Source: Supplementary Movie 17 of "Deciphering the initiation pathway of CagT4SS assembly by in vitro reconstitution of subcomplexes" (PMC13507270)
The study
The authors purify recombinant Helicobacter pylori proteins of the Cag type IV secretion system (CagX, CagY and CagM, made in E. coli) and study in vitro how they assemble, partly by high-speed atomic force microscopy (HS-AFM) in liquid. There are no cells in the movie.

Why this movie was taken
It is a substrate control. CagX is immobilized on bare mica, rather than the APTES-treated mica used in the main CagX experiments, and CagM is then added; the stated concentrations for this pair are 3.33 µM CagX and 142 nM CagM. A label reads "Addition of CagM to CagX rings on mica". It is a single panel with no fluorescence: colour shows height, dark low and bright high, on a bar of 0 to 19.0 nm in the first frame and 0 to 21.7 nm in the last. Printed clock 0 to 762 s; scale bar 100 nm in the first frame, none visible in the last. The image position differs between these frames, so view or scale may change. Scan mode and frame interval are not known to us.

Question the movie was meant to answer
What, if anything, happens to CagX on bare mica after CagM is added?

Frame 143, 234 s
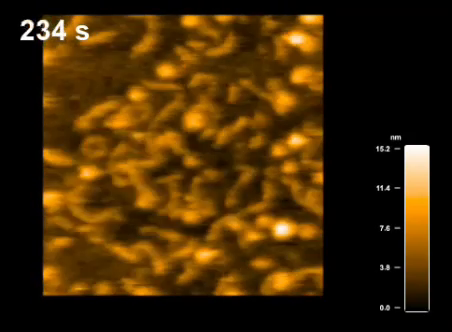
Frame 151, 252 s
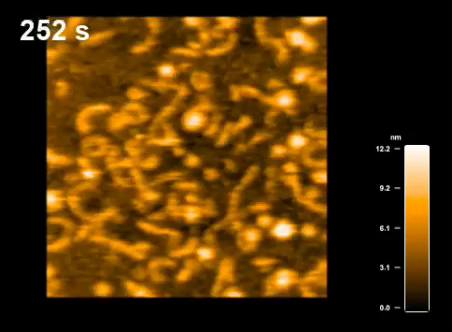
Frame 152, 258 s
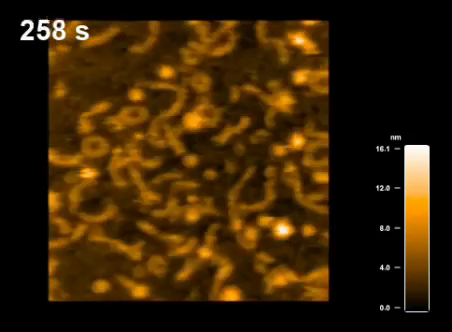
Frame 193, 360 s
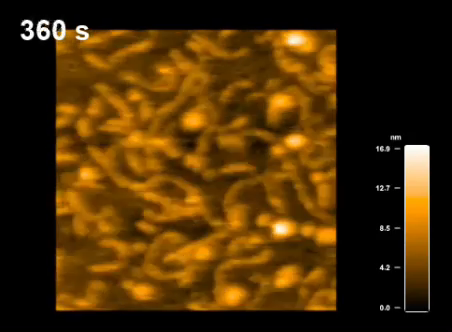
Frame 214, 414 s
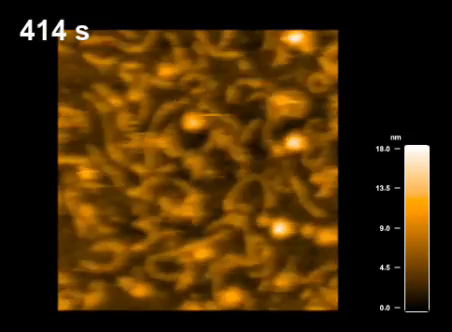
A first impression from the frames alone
Spatial pattern reverses: strands appear first near CagX, but pack densest and align best where CagX is sparse. Seen: to about 234 s strands crowd the centre and lower right while the upper left stays barest. By 582–654 s the left carries the dense nested arcs, while pockets beside right-hand CagX remain open. The notes record both halves but not the reversal. Inference: CagX could help capture early strands yet later act as fixed obstacles that disrupt local alignment, so seeding and packing would follow different rules. Uneven mica or delivery of protein could mimic this.

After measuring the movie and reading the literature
No clear reversal of strands around CagX
After CagM is added to CagX on bare mica, strands may start slightly more often beside CagX and later fill the surface evenly, but the reported swap to denser, better-aligned strands away from CagX is not shown once the moving view, particle halos and image edges are allowed for.

The tests that would settle this claim are missing: CagM alone on bare mica, and repeat fields with different amounts of CagX. Everything below comes from one field.

The movie shows CagX particles on bare mica becoming surrounded and then crowded by curved CagM-dependent strands. The first reader proposed that strands begin near CagX but later pack densest and align best where CagX is sparse.

The view itself moves by about 64 by 49 pixels while the sample stays in place on screen. Much of the bare upper-left seen early leaves the picture. CagX was also not scarce on the left at first: 12, 11 and 13 particles per third.

The early half is weak. At 126 s there is about twice as much strand signal 14-35 nm from CagX as farther away. But a similar ratio, 1.76-2.56, is already present at 18 s, before most strands, so much of it is particle halo. Growth from 18 to 126 s reaches p=0.04 in only one of nine skeleton tests. Around 18 of 22 particles the nearby empty surface fills more than the far average, against 61% of random positions; a wider exclusion gives 15 of 22, which is chance. In its favour, empty pixels near CagX fill more by 126 s, 0.27 against 0.15, p=0.010.

The late density reversal is not confirmed. Coverage never becomes lower near CagX, and pixels empty at 258 s fill to 0.54 both near and far. A strict ridge detector does show less near CagX, and the middle one drifts that way by 654-684 s; strands in crowded places have low relief and are missed, which could produce this. Left coverage was never below right in fixed coordinates.

Strands are better aligned on the left, but already at 234 s. The link between late alignment and distance from CagX looked strong across the window, yet alignment scores are inflated at image edges. Inside the edges the ratio is 0.83-0.93 and not significant at 540-654 s, although 258 s gives p=0.048. Obstacles are not supported: the deficit is weaker at particles still standing than at those that lost height, p=0.018, though that contrast shrinks when edge sites are dropped. Uneven mica is untested.

The source shows this movie in Supplementary Fig. 26c as failed ring formation and shows CagM binding CagX on the other substrate in Supplementary Fig. 4. Filaments packing on surfaces is known elsewhere. What is left is a possible faint placement bias beside CagX on bare mica, worth checking only with the missing controls.

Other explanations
1) CagX seeds, then acts as fixed obstacles spoiling alignment (first reader), about 10%. For: near early CagX sites late order is below the far mean at 5 of 9 standing and 12 of 12 lowered sites; interior near/far is below 1 at all times from 234 s, with p_lo 0.048 at 258 s. Against: the deficit is stronger where the particle no longer stands above 6 nm than where it does (label permutation p=0.018), absent in the right half late (1.19 at 630 s), and not significant at 354-654 s inside the edges. Caveat against my reading: using interior sites only, all but one of 5 standing sites are also below the far mean, so the class difference largely shrinks, and lowered sites may be buried CagX (17 of 21 still above 5.5 nm at 612 s, random 0.19).
2) Uneven mica or delivery, about 40% as cause of the left-right difference. For: coverage and interior order are both higher on the left by 234 s. Against: nothing decisive; no CagM-only field exists to test it.
3) Particle halo and tip width, about 50% as the whole early excess. For: ratios are already 1.76-2.56 at 18 s. Against: initially empty pixels fill faster near CagX, p=0.010.
4) Detector bias, about 75% as the cause of the apparent late density reversal. For: size grows with ridge threshold and height coverage shows none. Against: the middle threshold also falls to 0.84 at 684 s.

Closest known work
Nearest: PMC13507270 (source, opened): same data; CagM accumulates at CagX on APTES and forms filaments alone; left over is only a possible weak placement beside CagX on bare mica. PMC12912973 (opened, passages): RolA rodlets by HS-AFM, where lateral contact promotes elongation and simulations give aligned domains; no pre-placed foreign particles in what I read. PMC10709145 (opened, passages): FtsZ order depends on density and flexibility; active filaments on lipid. PMC7545167 (septins, HS-AFM; abstract only, not opened): diffusion-driven assembly and self-templating. Searches 29, 34, 35 showed no paper on CagM strand position relative to CagX.

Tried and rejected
First library ridge filter missed visible strands; dropped. Threshold 0.35 marked bare background and 0.8 kept too little signal. My own 12 s baseline ratio of 0.99 was withdrawn because it averaged in the titled start image. Loss of CagX over time was considered (18 of 21 sites above 6.5 nm falling to 6-7) but not claimed. The whole-window alignment result was downgraded after finding edge inflation. Supplementary Movies 4, 5 and 11 were viewed and judged unlike this case.

